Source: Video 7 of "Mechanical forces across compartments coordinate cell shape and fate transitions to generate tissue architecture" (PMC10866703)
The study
The authors examine how the hair follicle placode, a local thickening of the epidermis that gives rise to a hair follicle, takes shape in the mouse embryo. They combine live imaging of whole embryos, force measurements, genetic and drug treatments, and computer modelling.

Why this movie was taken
It is part of a survey of cell division in embryonic skin at two ages; this one is embryonic day 14.5 (E14.5). A dissected whole embryo with no drug treatment is imaged by spinning disk confocal microscopy (×40 water immersion), looking at the basal layer of the epidermis. Epidermal cells express Histone2B-mCherry (nuclei and chromosomes) and membrane-EGFP (cell outlines), switched on by K14-Cre. Three panels show the same field: left, merge (apparently nuclei cyan, membranes magenta); middle, nuclei in grey; right, membranes in grey. In the left panel a white circle marks the placode and white asterisks mark cell divisions; these marks are not on every frame. One frame every 10 min for 80 min; printed clock in h:min. The caption gives a 50 µm scale bar, but none is evident in the frames checked.

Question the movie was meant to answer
Where and how often do cells divide in the placode and in the surrounding epidermis at this age?

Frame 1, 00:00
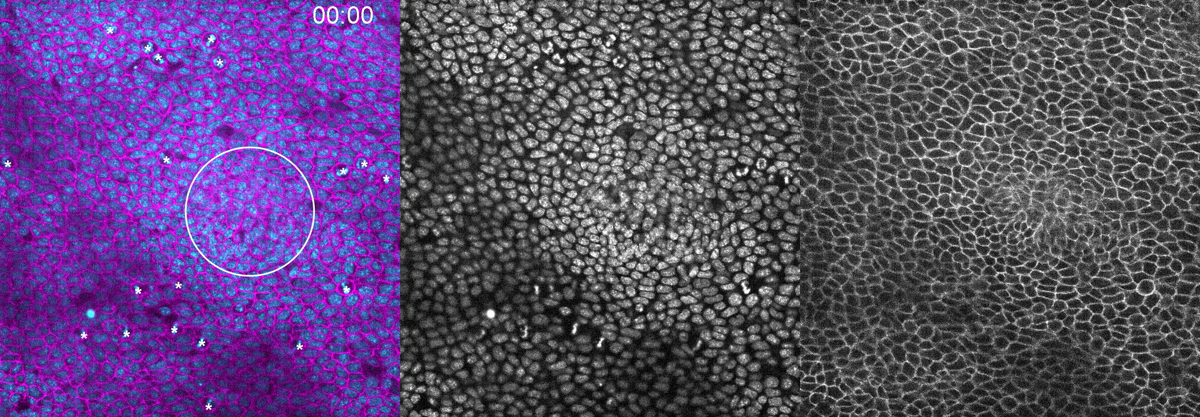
The basal epidermis of this E14.5 embryo is a proliferating sheet in which one patch of cells is building a hair follicle placode. Histone2B-mCherry reports chromatin and so reveals mitotic chromosomes, while membrane-EGFP outlines each cell. From other work, Wnt and Eda signalling specify placodes in exchange with the underlying dermis. Early placodes are known to form largely by cell rearrangement and compaction, with little proliferation, while the surrounding epidermis keeps dividing. Over 80 minutes the movie asks whether divisions follow that pattern here.

The placode is already established: its nuclei are crowded, and its cells show small, tightly packed profiles with membranes converging toward the centre. That fits tall, narrowed cells beginning to bend inward, although one optical plane through a curved tissue also blurs the central outlines. Some cells just outside are stretched along the placode border, perhaps under tension from it.

Nearly twenty cells are marked as dividing, all outside the placode. Several have condensed or paired chromosome masses within rounded outlines, as expected when cells round up for mitosis. One snapshot cannot give a rate, and mitoses within the placode could lie outside this plane. A single compact, very bright nucleus left unmarked is probably a dying cell.

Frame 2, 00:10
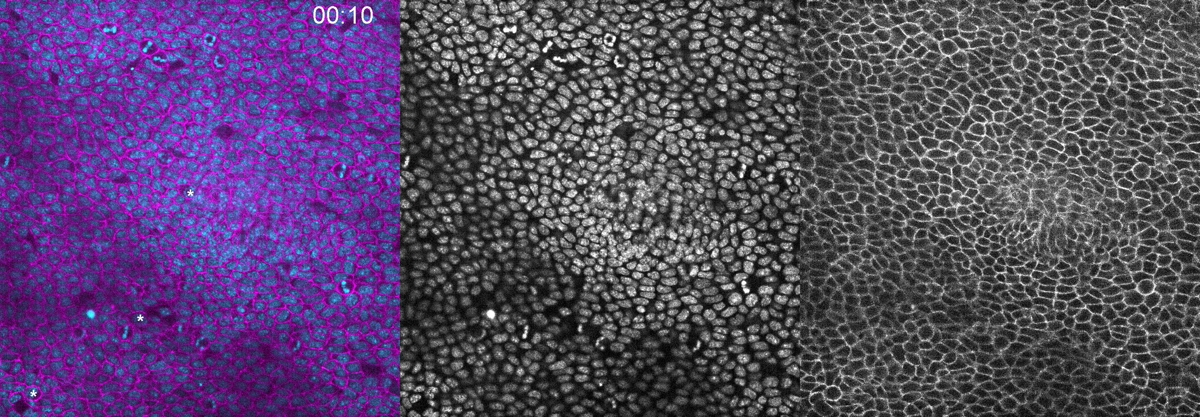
The epidermis keeps dividing, and most of the mitoses already under way have not finished after ten minutes. Without the marks over them, several of those rounded cells show condensed chromosomes: a bar-like plate beside the placode, probably metaphase seen edge-on, and a curved, ring-like mass farther away, probably prometaphase or a plate viewed along the spindle. Such cells are probably still attaching and aligning chromosomes, and I see no clear wave of separation into daughters.

Only three cells carry marks now, apparently because each division is marked when first detected, so the drop from nearly twenty does not mean proliferation has slowed. Two of the three lie well outside the placode, but the third sits at its rim, just within the previously drawn circle, so exclusion of division is less absolute at the margin. The packed placode centre is essentially unchanged. The compact bright nucleus also persists unaltered, consistent with a dying cell.

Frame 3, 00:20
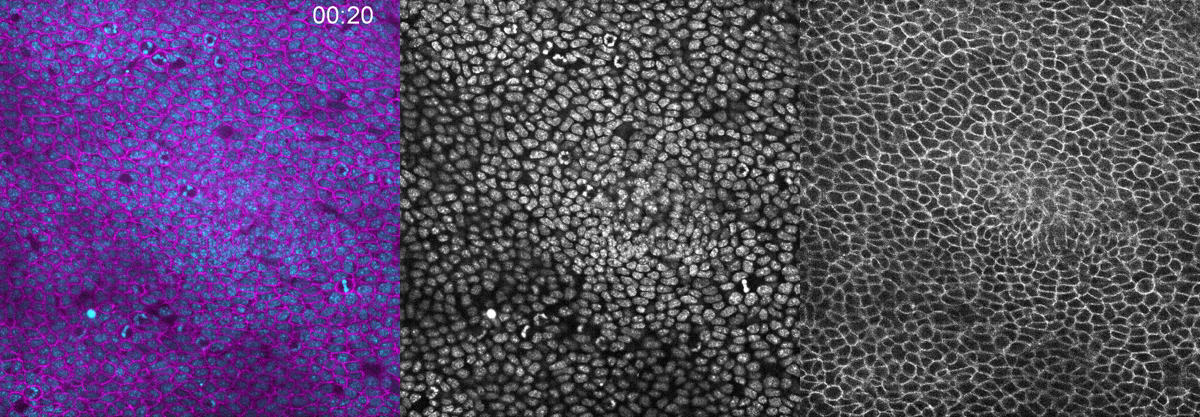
Mitosis is still advancing through its early stages, and the rim of the placode really is taking part. The cell marked there ten minutes ago had only mottled chromatin, but now has dense, separate chromosome clumps in a cleared space, consistent with prometaphase. The two marked cells farther away also show condensed chromosomes, and no new division is marked in this frame.

To one side of the placode, a dividing cell's chromosomes change from a bar to a ring in the same place. The metaphase plate has probably turned from edge-on to face-on, which would tip the spindle out of the epithelial plane. Spindles are known to rotate before anaphase in other epithelia. A shift in focus or chromosomes still gathering could also explain it.

Two rings farther out persist, so those cells have not begun separating their chromosomes, perhaps still awaiting stable spindle attachment. The crowded placode centre shows no clear mitosis in this plane.

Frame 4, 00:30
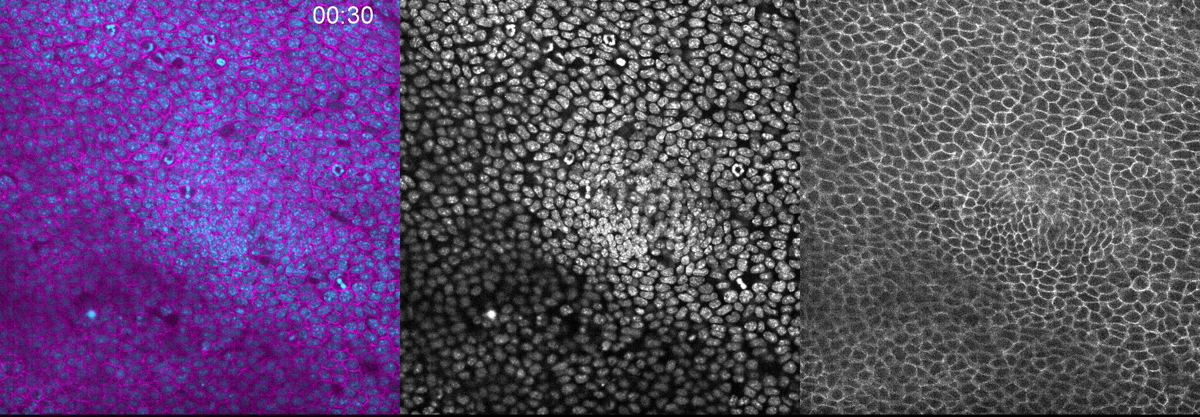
The dividing cell at the placode rim has brought its chromosomes into alignment: the separate clumps of ten minutes ago are now one narrow bar, consistent with a metaphase plate seen edge-on. Its chromatin was only mottled at 00:10, so it reached a probable plate in roughly 20 minutes, presumably as spindle microtubules captured the kinetochores. Just outside the rim, a neighbour's open ring has drawn into a narrower oval, as chromosomes gathering toward a plate would.

A mitotic cell farther out has changed abruptly. Its crescent of chromosomes is now one solid, very bright mass, and its round outline has shrunk. Chromatin collapse in a dying mitotic cell would look like this, but so would one sister set seen from the spindle pole. Other rings and a plate persist nearby.

On one side of the placode, curved and bar-shaped chromosome masses disappear while neighbouring nuclei blur and dim, so that tissue has probably left the focal plane and I would not count these as divisions. One bar there has given way to a short compact mass at one end of the old cell, possibly a daughter set whose sister lies deeper. The placode centre shows no clear mitosis in this plane.

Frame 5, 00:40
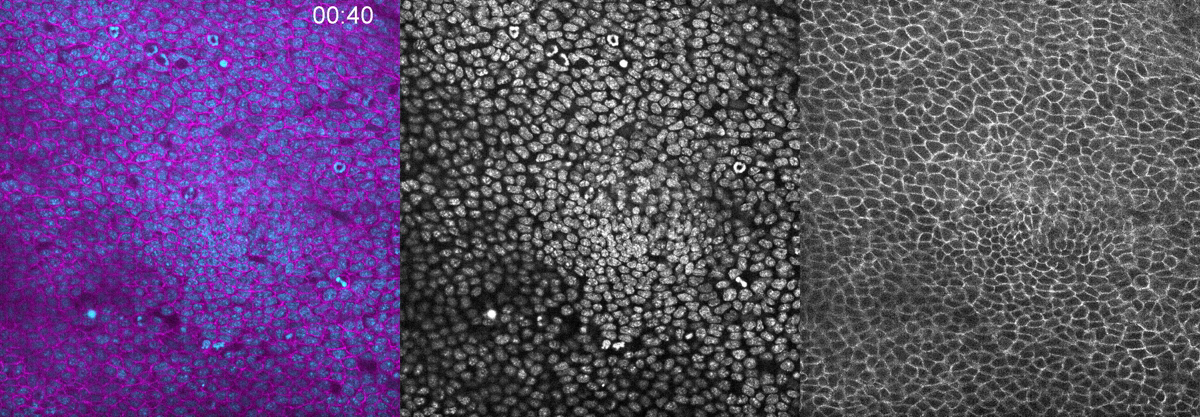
A cell just outside the placode has divided. The oval of chromosomes it held at 00:30 is now two small compact masses about one nuclear width apart, and a new membrane runs between them where there was none, so anaphase and at least the start of cytokinesis fitted into ten minutes. It took about 20 minutes from an open ring at 00:20 to two daughters.

Its neighbour at the placode rim has not followed. That cell's bar has become dimmer clumps in a cleared space, within the same rounded outline, so its plate has probably tilted. The large ring beside the placode has also held its form, either completing attachments or viewed face-on. Well outside, a rounded cell now shows a curved band of condensed chromosomes, a newly visible mitosis.

Beyond the opposite margin, two lumpy condensed masses lie side by side, but they are not sisters: a membrane has separated the two cells since the start, and one still had an ordinary interphase nucleus at 00:10. They are adjacent mitotic or dying cells. Nearby, a bright dumbbell-shaped mass persists undivided in its round outline.

The crowded placode centre still shows no clear mitosis.

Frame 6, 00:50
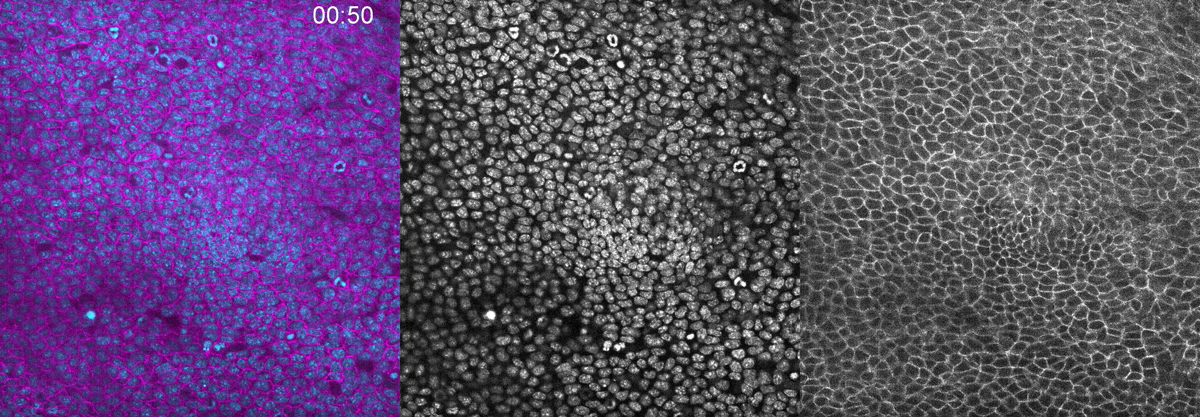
The rim cell is still in mitosis: its chromosomes again form distinct clumps around a cleared centre inside a rounded outline. About 40 minutes after its mottled chromatin was noted it has shown no anaphase, whereas the two daughters of its neighbour stay apart, compact and divided by a membrane. The same patch of epidermis therefore holds a prompt division and a slow one.

On the opposite side, the bar that gave way to a compact mass now has a cell boundary beside it and a faint second mass beyond that, so this was probably another division with one daughter deeper in the tissue.

The cell whose chromosomes collapsed into a solid mass has lost much of its round outline and has a small membrane vesicle beside it. This looks more like apoptotic blebbing than a completed division, though I cannot exclude the latter.

The dumbbell-shaped chromatin has become a curved piece and a smaller knob within one round cell, so a turning plate or fragmenting chromatin both remain possible. The ring beside the placode persists, as do several farther out, perhaps waiting on attachment or stressed by culture and imaging. The placode centre still shows no clear mitosis.

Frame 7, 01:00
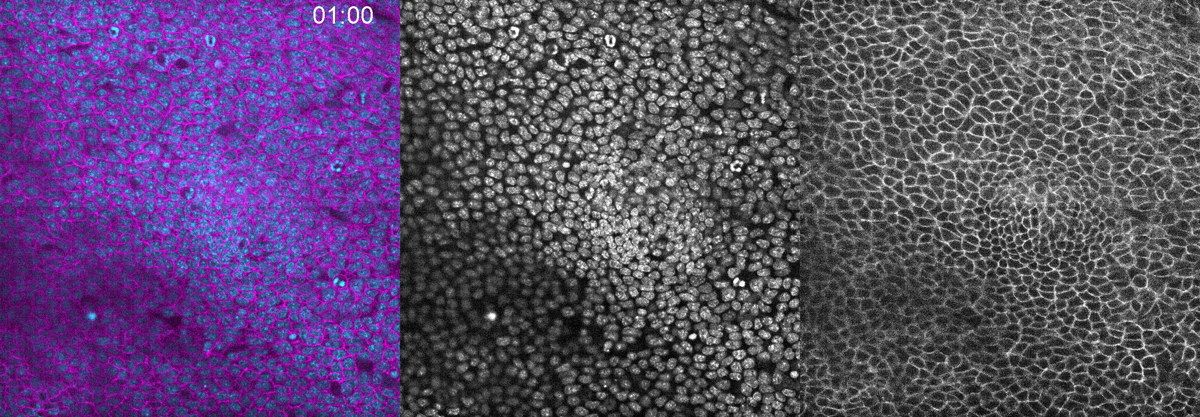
Chromosome alignment is progressing in at least one cell of the surrounding epidermis. Well outside the placode, a curved chromatin mass has become a narrow bar, probably a metaphase plate seen edge-on, although a plate turning in place would look similar. The ring beside the placode persists but now has a gap, and that cell still has not visibly entered anaphase. A more distant ring has become a long oval with two nearly parallel sides, which could be early separation or a tilted plate.

Beyond the margin, the curved piece and knob are still both present inside a single round outline with no furrow, so they are not a pair of daughters; misplaced chromosomes or fragmenting chromatin remain possible. 

The rim cell is still rounded, with its chromosomes gathered into one irregular condensed mass, so it remains in mitosis about 50 minutes after it was first marked. The daughters of its divided neighbour stay compact and separate. Tissue on one side of the placode has dimmed and blurred, and the two adjacent condensed cells there are fainter but in place. The same focal shift may explain the sharper convergence of placode membranes. The crowded placode still shows no clear mitosis.

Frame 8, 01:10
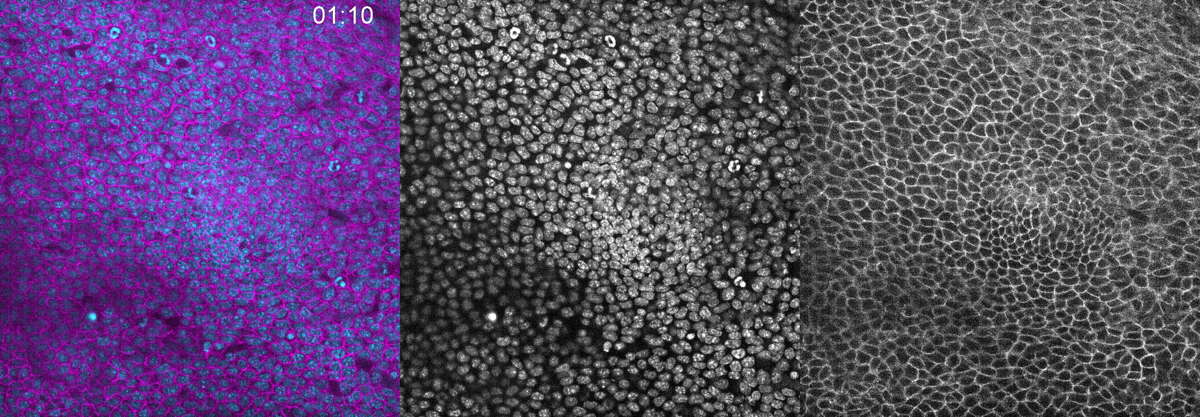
Chromosome alignment is still unfinished in several epidermal cells. The rim cell, which has stayed round since 00:10, now shows a short bar with a second arm off to one side, so part of its chromosomes lie away from any plate. It has spent about an hour in mitosis without visible anaphase, while its neighbour's two daughters, formed by 00:40, remain compact and separated by a membrane.

Farther out, the narrow plate now has a small side projection, perhaps chromosomes not yet fully aligned. The long oval has closed into a ring, so my suggestion of early separation now looks wrong. The ring beside the placode has become lobed and open on one side.

Beyond the margin, the curved piece and knob persist in one round cell, still undivided, which favours misplaced chromosomes or fragmenting chromatin over sister sets. Next to it in the sheet, the two adjacent condensed cells are clear again as the tissue sharpens, each with its chromatin drawn into a compact mass. The crowded placode centre still shows no clear mitosis.

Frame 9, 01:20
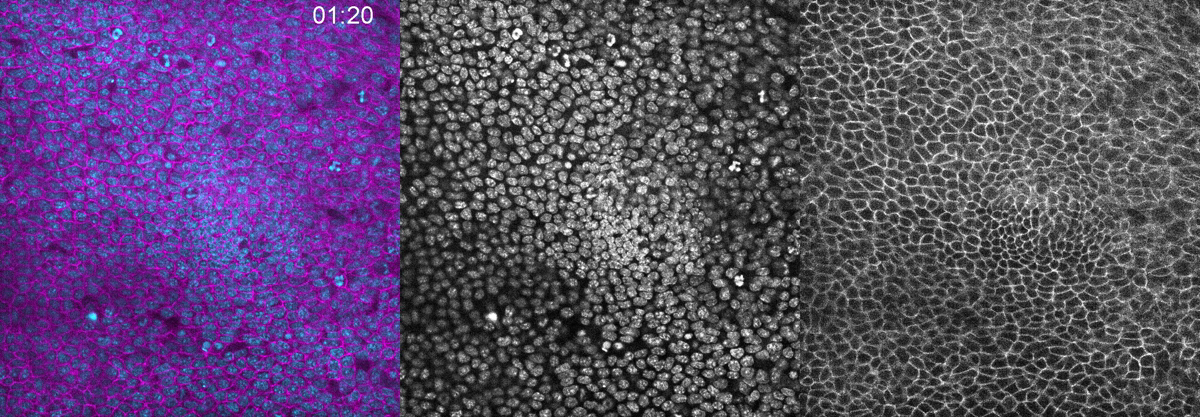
Many of the mitotic cells around the placode end the movie still undivided. At least six that were condensed at 00:00 have kept mitotic chromatin in an undivided outline for the full 80 minutes. The ring beside the placode has broken into a few compact lobes with no two matched daughter sets. Its chromosomes have probably clumped after a long delay, perhaps on the way to mitotic death, although a tilting plate could look similar.

Beyond the margin, the curved piece and knob have drawn into one lobed cluster, which leaves pyknosis and scattered chromosomes both possible. The rim cell is still round, with a bar along one side and a smaller mass opposite. That could be the start of separation, but the two parts are unequal and no furrow is seen. The narrow plate farther out persists.

The cell that divided between 00:30 and 00:40 shows two compact daughters, each within its own outline, so mitosis can still finish in this tissue. The crowded placode centre again shows no clear mitosis in this plane. Overall, visible mitosis was concentrated in the surrounding epidermis, with one clear case at the rim, but slow or stalled mitoses limit any estimate of division rate.

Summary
The embryonic epidermis combines two activities: proliferation in the surrounding basal sheet and compaction in a hair follicle placode. The placode is already established at 00:00, with crowded nuclei and narrow cell profiles converging on its centre. It stays that way to 01:20, and the sharper packing seen from 01:00 may only reflect a shift in focal plane.

Nineteen cells around the placode are marked as dividing at 00:00, many with condensed chromosomes in rounded outlines. At 00:10 three more are marked, one at the placode rim. That cell rounds up and condenses its chromatin, forms a probable plate at 00:30, and is still round and mitotic at 01:20.

One cell just outside the placode clearly divides: an open ring at 00:20 narrows at 00:30 and is two compact masses with a membrane between them by 00:40. Another bar on the far side probably divides between 00:20 and 00:30 with one daughter deeper. Most other figures do not finish. At least six cells stay condensed and undivided for all 80 minutes, and the ring beside the placode breaks into lobes by 01:20. One crescent collapses into a solid mass at 00:30, loses its round outline and probably dies. A compact, probably dying nucleus persists throughout.

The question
The movie answers where cells divide fairly well, but how often only partly. Mitoses lie mostly in the surrounding epidermis: all 19 marks at 00:00 are outside the placode, and of the three at 00:10 only one is at its rim. I saw no clear mitosis in the crowded centre in any frame. This fits a placode that proliferates less than its surroundings, but the marked circle holds only about 9% of the nuclei in this plane. If mitoses were spread evenly, fewer than two of the 19 would fall inside, and none would do so by chance nearly one time in five. One placode therefore cannot establish the pattern, and divisions outside the focal plane could be missed.

Twenty-two marked cells in 80 minutes is not a rate. Most were already in mitosis at the start, few new entries were seen, focus falters on one side (00:30, 01:00), and many cells did not visibly finish.

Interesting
First, prompt and stalled mitoses sit side by side. A cell near the rim goes from ring to daughters in about 20 minutes, while several others stay condensed for 80. In the group's E15.5 movie, also at ten-minute intervals, at least four of the ten basal cells marked have split into two sets by 00:30. The delay here is therefore not simply how these reporters look, and may be a checkpoint arrest leading to death, or stress in this embryo. I am fairly confident of the delay, less so of the cause. Less light, full z-stacks, a caspase reporter and fixed, unimaged littermates would help separate these.

Second, a plate beside the placode changes from a bar to a ring between 00:10 and 00:20 inside an unchanged round outline, which may be the spindle turning out of the epithelial plane. In other E14.5 epidermis, plates are known to keep rotating before anaphase [PMC6592681]. My confidence is moderate at best, because chromosomes still gathering could look similar. Three-dimensional imaging with a spindle marker at one-minute intervals would test it.

Third, cells just outside the placode border are on average weakly elongated around it at 00:00, perhaps because that tissue is under tension. The shape is visible, but the force is not. The group's companion laser-ablation movie is captioned as showing tensile stress at this boundary at E14.5; comparing recoil along and across the border with cell shape in the same embryo would link the two.

